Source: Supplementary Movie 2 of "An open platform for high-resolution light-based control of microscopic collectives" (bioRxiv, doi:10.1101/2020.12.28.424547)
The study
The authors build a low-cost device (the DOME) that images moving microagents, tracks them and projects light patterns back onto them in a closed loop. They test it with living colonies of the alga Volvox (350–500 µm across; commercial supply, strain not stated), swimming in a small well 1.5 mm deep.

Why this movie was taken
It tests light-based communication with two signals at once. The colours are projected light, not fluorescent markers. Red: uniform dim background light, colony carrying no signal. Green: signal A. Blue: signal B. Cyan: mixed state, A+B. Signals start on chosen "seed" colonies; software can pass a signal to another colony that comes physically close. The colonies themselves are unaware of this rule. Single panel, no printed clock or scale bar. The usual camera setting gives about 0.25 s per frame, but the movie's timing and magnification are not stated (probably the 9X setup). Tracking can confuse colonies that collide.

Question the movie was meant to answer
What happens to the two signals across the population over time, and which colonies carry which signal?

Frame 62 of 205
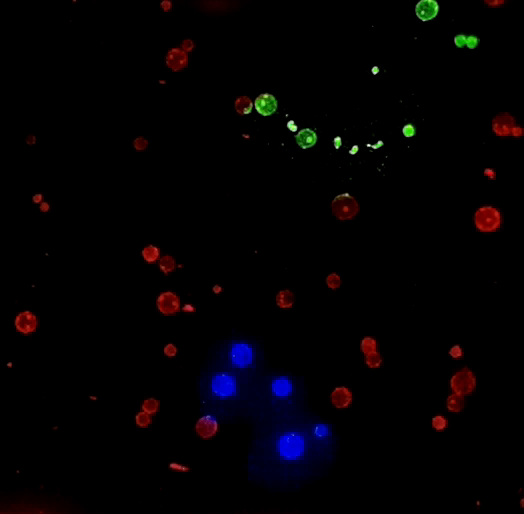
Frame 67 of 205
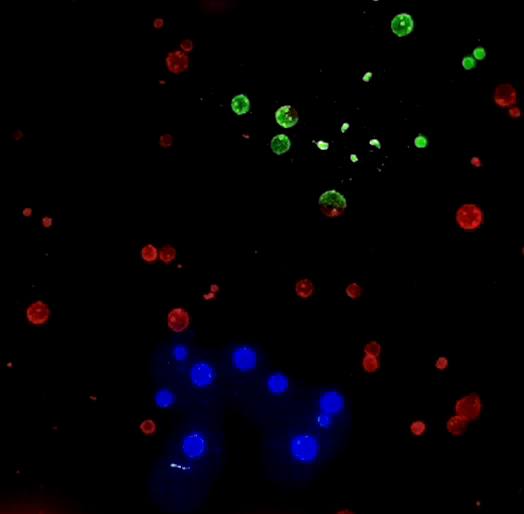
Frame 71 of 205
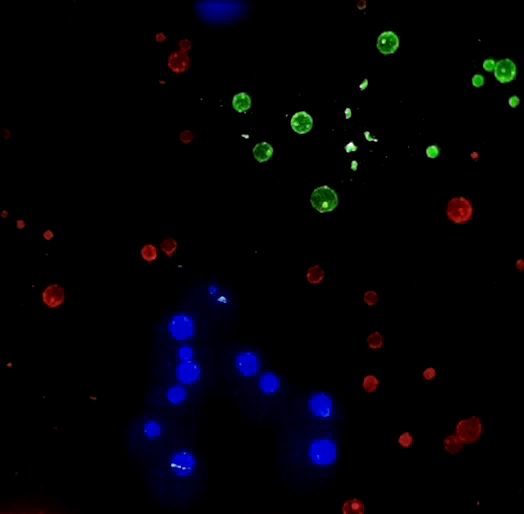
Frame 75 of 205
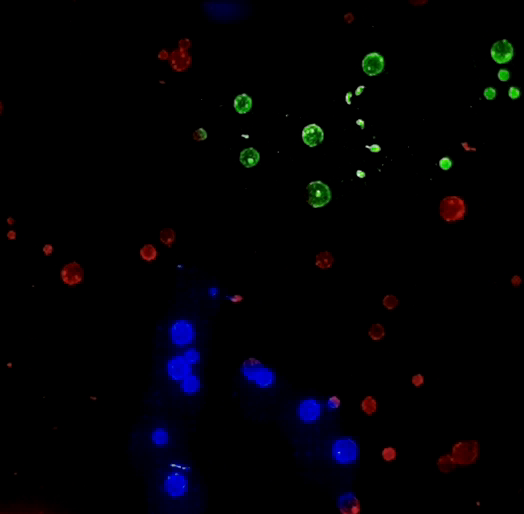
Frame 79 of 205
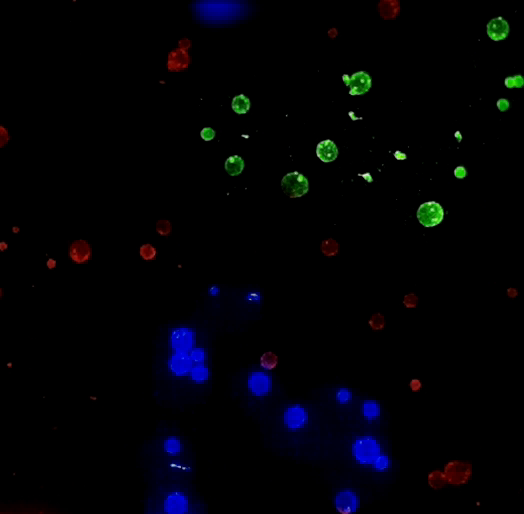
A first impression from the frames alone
Long swimming paths share a handedness, and one colony makes an almost complete large loop. The large colony half lit below the A group at frame 62 can be followed by eye away from its start, down through the middle of the well, along the lower side, up the far side and back near its start by frame 205. The loop is counterclockwise on screen and very roughly 8-11 large-colony diameters across. At least four other long arcs turn the same way: a mid-sized A colony (62-131), an A colony entering from the upper corner (62-99), an unlit colony beside the near wall (71-115) and a large colony entering from that side that later becomes A+B (143-205). One large colony (about 151-188) and the misshapen circler turn the opposite way. Volvox colonies are known to spin with a fixed handedness, and a spinning swimmer near a wall can curve consistently. A shared turning bias would make encounters, and so signal spread, non-random. Neighbouring colonies travel in opposite directions at the same time, which argues against one well-wide swirl.

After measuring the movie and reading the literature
Swimming Volvox colonies share a weak turning bias
In this one movie 76 of 110 tracked Volvox swimming paths curve counterclockwise on screen and one large colony draws a nearly complete loop, but a planned repeat in an independent movie showed no such bias (26 of 56), and the cause was not tested.

Volvox colonies swim while spinning about their long axis. A spinning sphere far from any boundary should go straight or follow a helix. The first reader saw colonies in a shallow well curving one way, and one closing a large loop. I asked whether this is a population bias, and whether the colonies or the water cause it.

The decisive limits come first. The only adequate independent sample, Movie 1, shows no bias in the planned measurement (26 of 56 tracks counterclockwise). Tracers at colony depth, colony depth itself, spin sense and a view from the other side are not available.

In this movie both parts of the observation are there. The large colony of frame 62 turns about 347 degrees counterclockwise over a 788-pixel path and ends 50 pixels from its start; its identity is least certain around two late contacts. Of 110 track pieces, 76 turn counterclockwise and 34 clockwise, mean 0.69 degrees per frame. The sign flips when frames are mirrored or time reversed. Pieces of one colony are counted more than once; one-entry snapshots give 23:10, 15:11 and 14:7. The bias is a weak drift. Two halves of a track do not predict each other, the last third of the movie and the bottom of the field show little, the smallest objects show none, and strong clockwise turners exist.

Bulk flow is a poor explanation. Visible specks do not rotate, while an injected swirl of 0.4 degrees per frame is recovered. Near neighbours are not aligned. Many specks are stuck on glass, so mid-depth flow is not excluded. Wall following is not excluded either: a weak counterclockwise circulation exists, and colonies circling clockwise turn counterclockwise only insignificantly (39 of 64).

Movie 4 shows the same sign (21 of 30; Wilcoxon p=0.10), but shared debris suggests the same well. Movie 3 has too few tracks (6 of 10). A post hoc cut of tight loops gives 33 of 54 in Movie 1, which I do not count as a repeat.

The best reading, about even odds, is a weak turning bias of the colonies' own swimming in this well. Its cause, including any link to axial spin, is inference. An unplanned comparison suggests that blue or cyan light weakens it, but position, time and blue bloom confound this. Whether the bias affects signal spread was not tested.

I found nothing on turning sense in the paper; its Figure 2 shows stills and speeds. Axial spin in Volvox, helices in Gonium and circling bacteria near surfaces (abstract) are known. My search found no printed turning bias for Volvox, but it was short, and Dancing Volvox could not be opened.

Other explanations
1. Chance plus repeated counting of the same colonies: about 0.2. For: pieces not independent, Movie 1 null, weak first and last windows. Against: p=8e-5, same sign in all three windows.
2. Wall following with one circulation sense: about 0.17. For: mean CCW circulation 0.20 deg/frame (CI 0.07-0.32); bias significant only in CCW-orbiting samples (59:22, against 39:25). Against: bias in the central 100 px (+0.98) is not lower than near the frame edge (+0.77). The well walls lie outside the frame, so this is incomplete.
3. Well-wide bulk swirl: about 0.08. For: Movies 1 and 3 show slow CCW speck rotation (0.012 and 0.028 deg/step), and mid-depth flow is unseen. Against: no speck rotation in the main movie, no neighbour alignment.
4. Steering by light: about 0.02 as the sole cause, since the bias is present under red alone (47:14) and does not depend on heading in the main movie. Movie 1 does have a heading term (-0.72 deg/step, CI -1.07 to -0.44).
5. Tracker or contact artefact: about 0.03 after mirror, reversal and contact exclusion.

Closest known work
Nearest opened: PMC2920248 (passages): V. rousseletii always rotates counterclockwise seen from behind, one turn per 1-3 s, while swimming. Same: fixed spin handedness. Left as new: a population excess of one in-plane turning sense, in one movie.
PMC5070036 (passages; abstract): Volvox spins because flagella beat with an azimuthal offset. No in-plane turning bias in the passages seen.
PMC7616084 (passages): Gonium, left-handed body rotation and helical paths about a straight axis, not in-plane circling.
PMC4438609 (abstract only): E. coli circles near surfaces, with sense and curvature set by the surface. Nearest kind of effect.
PMC6412834 (passages): Volvox driving cargo in a channel; nothing found on turning sense.
PMC11009755 (abstract only): later DOME work on live-cell imaging.
Dancing Volvox (Drescher 2009), the most relevant missing paper, could not be opened: the id tried returned an unrelated paper. Older reports of Volvox deviating sideways from a light beam are recalled from memory only, untested.

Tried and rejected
Automatic follower lost the big loop at about frame 79; replaced by waypoints snapped to detections. One script failed on syntax. Size and speed dependence of curvature: none (rho 0.04 each). Steering to one light direction: heading terms near zero in the main movie, present in Movie 1. Movie 3 trails spoiled segmentation and left only 10 tracks. Spin sense not attempted: spots would alias and front and back cannot be told apart. The tight-loop cut was chosen after seeing Movie 1 and is not used for the main claim.

